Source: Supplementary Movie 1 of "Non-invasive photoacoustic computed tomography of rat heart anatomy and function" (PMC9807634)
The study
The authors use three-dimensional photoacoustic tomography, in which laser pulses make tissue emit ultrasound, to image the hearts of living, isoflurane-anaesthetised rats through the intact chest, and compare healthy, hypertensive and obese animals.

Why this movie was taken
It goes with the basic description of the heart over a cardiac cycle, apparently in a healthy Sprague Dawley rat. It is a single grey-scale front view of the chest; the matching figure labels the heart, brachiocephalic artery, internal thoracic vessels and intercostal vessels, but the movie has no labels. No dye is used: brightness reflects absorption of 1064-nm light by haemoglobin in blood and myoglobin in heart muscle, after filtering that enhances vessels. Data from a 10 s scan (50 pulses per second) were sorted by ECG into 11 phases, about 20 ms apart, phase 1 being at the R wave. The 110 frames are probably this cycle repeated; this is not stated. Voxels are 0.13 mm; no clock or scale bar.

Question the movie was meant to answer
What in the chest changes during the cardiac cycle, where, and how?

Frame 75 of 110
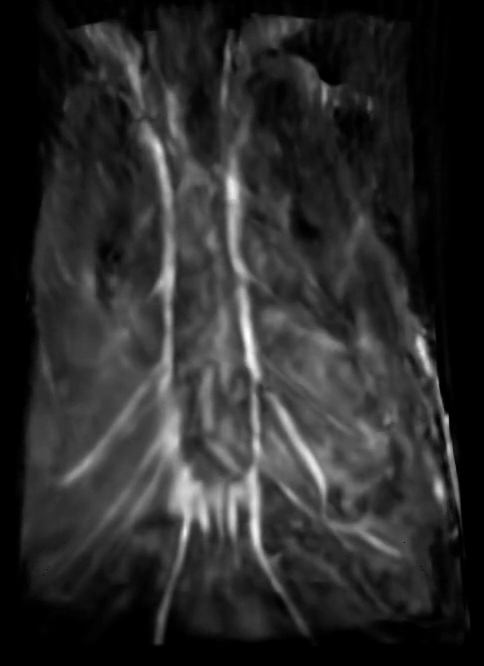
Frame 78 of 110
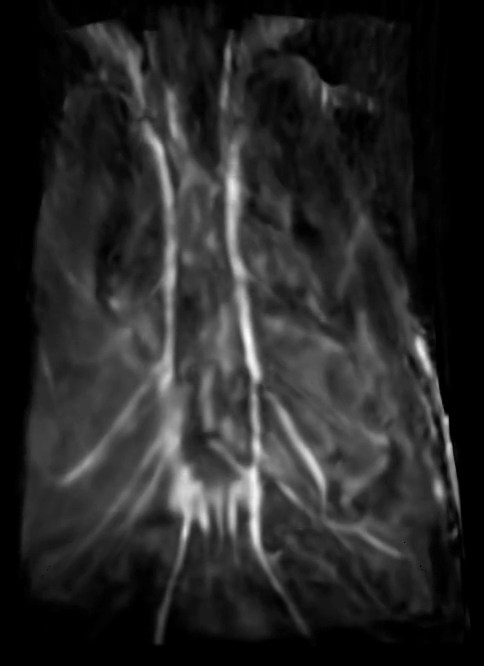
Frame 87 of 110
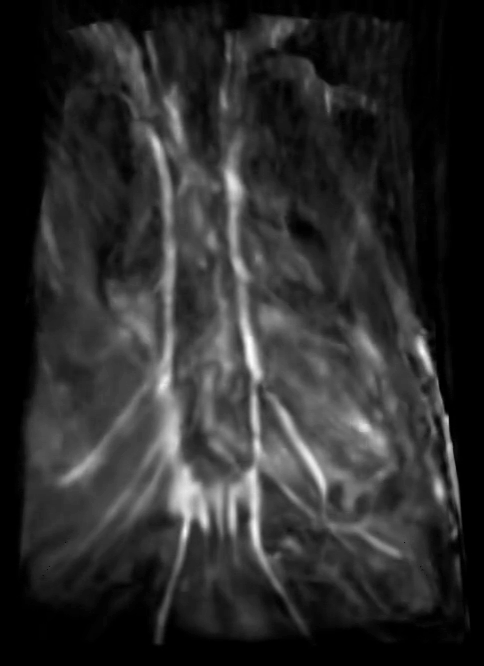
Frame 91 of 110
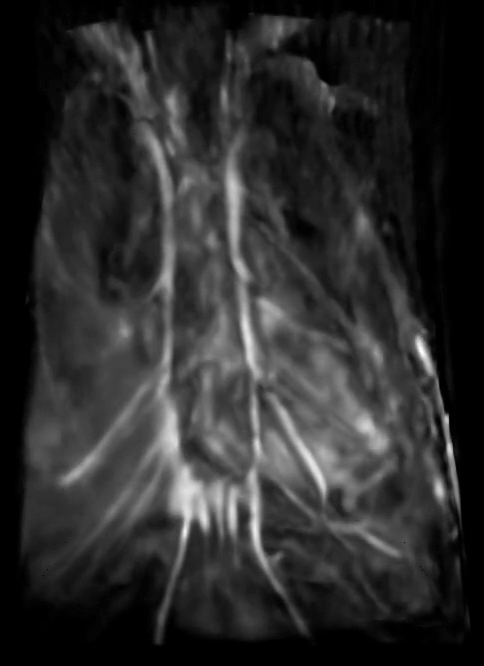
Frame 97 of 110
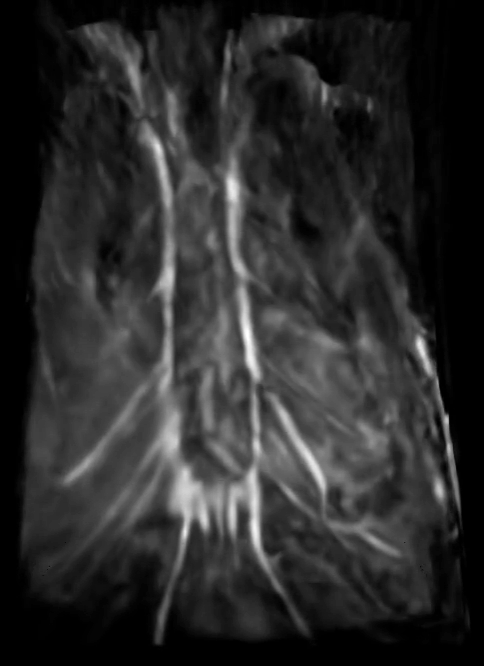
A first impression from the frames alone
Right-sided basal patch builds through contraction and recovery, then collapses before the ventricles are fullest. Seen: the patch appears as the ventricles dim (78), broadens to about frame 87 and is a small spot by 91, before the ventricular peak near 93. Known: an atrium fills in ventricular systole, conducts blood in early diastole and contracts just before the ventricles. Inference: this may be right atrial reservoir and pump behaviour seen without dye through an intact chest. It could also be the base moving into and out of the view. Because it grows while the ventricles recover, it is not a simple mirror of ventricular brightness.

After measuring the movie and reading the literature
Right heart-edge patch brightens, then fades before beat
In one rat's chest imaged with light and sound, a patch at the upper right edge of the heart brightens while the ventricles contract, stays bright as they relax and fades just before the next beat, which fits the known cycle of the right atrium but does not prove it, and part of its apparent late growth is a brightness change across the whole picture.

What would decide the question could not be done: the published movies are projections and slabs, so the structure cannot be followed in depth, joined to the great veins or measured as a volume. The available indirect tests were weak or went against a specific atrial reading.

The patch itself is real. In one rat, over one averaged cycle replayed five times, a patch lateral to the right internal thoracic vessel appears as the ventricles dim and collapses to a spot between frames 87 and 91. Its collapse is deeper, and its rise larger, than in all 148 windows tested outside the heart.

The reported shape needs correcting. At frame 87 most of the picture brightens, and the patch's late growth is ordinary among outside windows. After gain correction the patch peaks at 0.50-0.59 of the cycle and stays high to 0.82 before falling. Its upper part, and the patch relative to adjacent tissue, still peak late, so late growth is unresolved. "Stays bright while the ventricles recover" is safer than "grows".

An atrium stores blood during ventricular contraction and contracts just before the next beat. Position and timing fit the right atrium: the patch lies in the right edge of the authors' heart outline, is bright at 6/11-8/11 of the cycle and is gone by 10/11, while the paper puts the atrial maximum near 6/11. Fig. 1c places the P wave before R at a time compatible with the collapse, in a faster recording.

The chamber test does not add specific support. In the coronal movie a dark pocket beside the labelled right atrium follows the patch, but 18 of 143 heart windows and 15 of 226 outside windows do so with equal swing, and a 15-pixel shift can abolish the match. In the sagittal movie, 4 of 5 boxes near the right atrial label varied in the opposite sense. Movement is a serious rival: in-plane flow explains about 59% of the rise, though only about 22% of the collapse.

I therefore put a right atrial origin at about 65% and volume change as the main cause at about 40%. Reservoir and pump action are untested.

Nothing new in biology remains. The source paper states the atrial timing, shows the patch unlabelled in Fig. 2a and, by its caption, plots right atrial volumes in Fig. S7, which I could not open. Human CT of the right atrial appendage gives a similar sequence. Un-normalised 3D data with the P wave marked would settle it.

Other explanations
1. Movement of the heart base or atrioventricular groove without volume change, about 40% as the dominant cause. For: in-plane flow from phase 2 to 12 averages 6.6 px and un-warping removes about 59% of the mean intensity rise; bright signal shifts in the kymograph. Against: un-warping removes only about 22% of the collapse from phase 18 to 20; local divergence is +0.036 then -0.04, weak signs of expansion then shrinkage. Motion in depth cannot be excluded.
2. Display or reconstruction gain, under 10% as the whole explanation, but it explains much of the growth to frame 87. For: whole-frame mean rises 7% from phase 16 to 18; Methods self-normalise the vesselness image. Against: rise and collapse lie beyond all 148 outside windows.
3. Another structure (right ventricular outflow or groove, right coronary vessels, vena cava, thymus or lung edge), about 30%. For: the movie 3 band runs on along the heart's right border toward the ventricle; the dark-area tests are not specific. Against: position at the right edge of the heart outline beside the labelled RA.
4. Simple mirror of the ventricles, under 10%. Against: raw patch is still high at phase 18 when the ventricular area has recovered to 94.6 from 78.8.
Identity (atrium or other) and mechanism (volume, movement, gain) are separate questions, so these do not sum to one.

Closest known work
PMC9807634 (source, opened): nearest. Same rat movie; atrial maximum near 6/11 T; right atrial volume plots by caption. Differs: this front-view patch is not discussed.
PMC12226891 (passages opened): human CT of right atrial appendage; minimum at 5% of the cycle, peak at 45%, minor second peak at 75%, little change at 65-85%. Similar order to the corrected patch. Differs: human, contrast CT, true volumes.
PMC5056480 (passages opened): human MRI, reservoir, conduit and pump function of both atria. Same physiology, other species and method.
PMC4486932 (passages opened): dye-free optoacoustic signal over the cycle in mouse left atrium and ventricle. Differs: mouse, left atrium.
PMC6557887 (passages opened): mouse optoacoustic profiles from both atria, used for rhythm. Differs: rhythm, not filling.
PMC12660765 (passages opened): mouse whole-heart optoacoustic imaging with RA labelled. Differs: no right atrial phase curve in passages read.
Left as new: only the phase-by-phase measurement of this one patch and of the brightness step; no new biology.

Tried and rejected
Raw peak at frame 87 as maximal filling: rejected, outside windows brighten as much. Five cycles as replicates: rejected. Large RA box in movie 3 (x160-240, y300-400): did not follow atrial filling. Smaller lateral pocket, chosen after that failure: fits, but the null scan shows many windows fit as well and small shifts break the fit, so withdrawn as specific support. Movie 2 RA boxes: 4 of 5 against. Brightest-pixel tracking in movie 1: jumps between structures. Optical flow: cannot separate depth motion from volume. Gain references vary in how much they brighten, so the corrected curve is approximate.

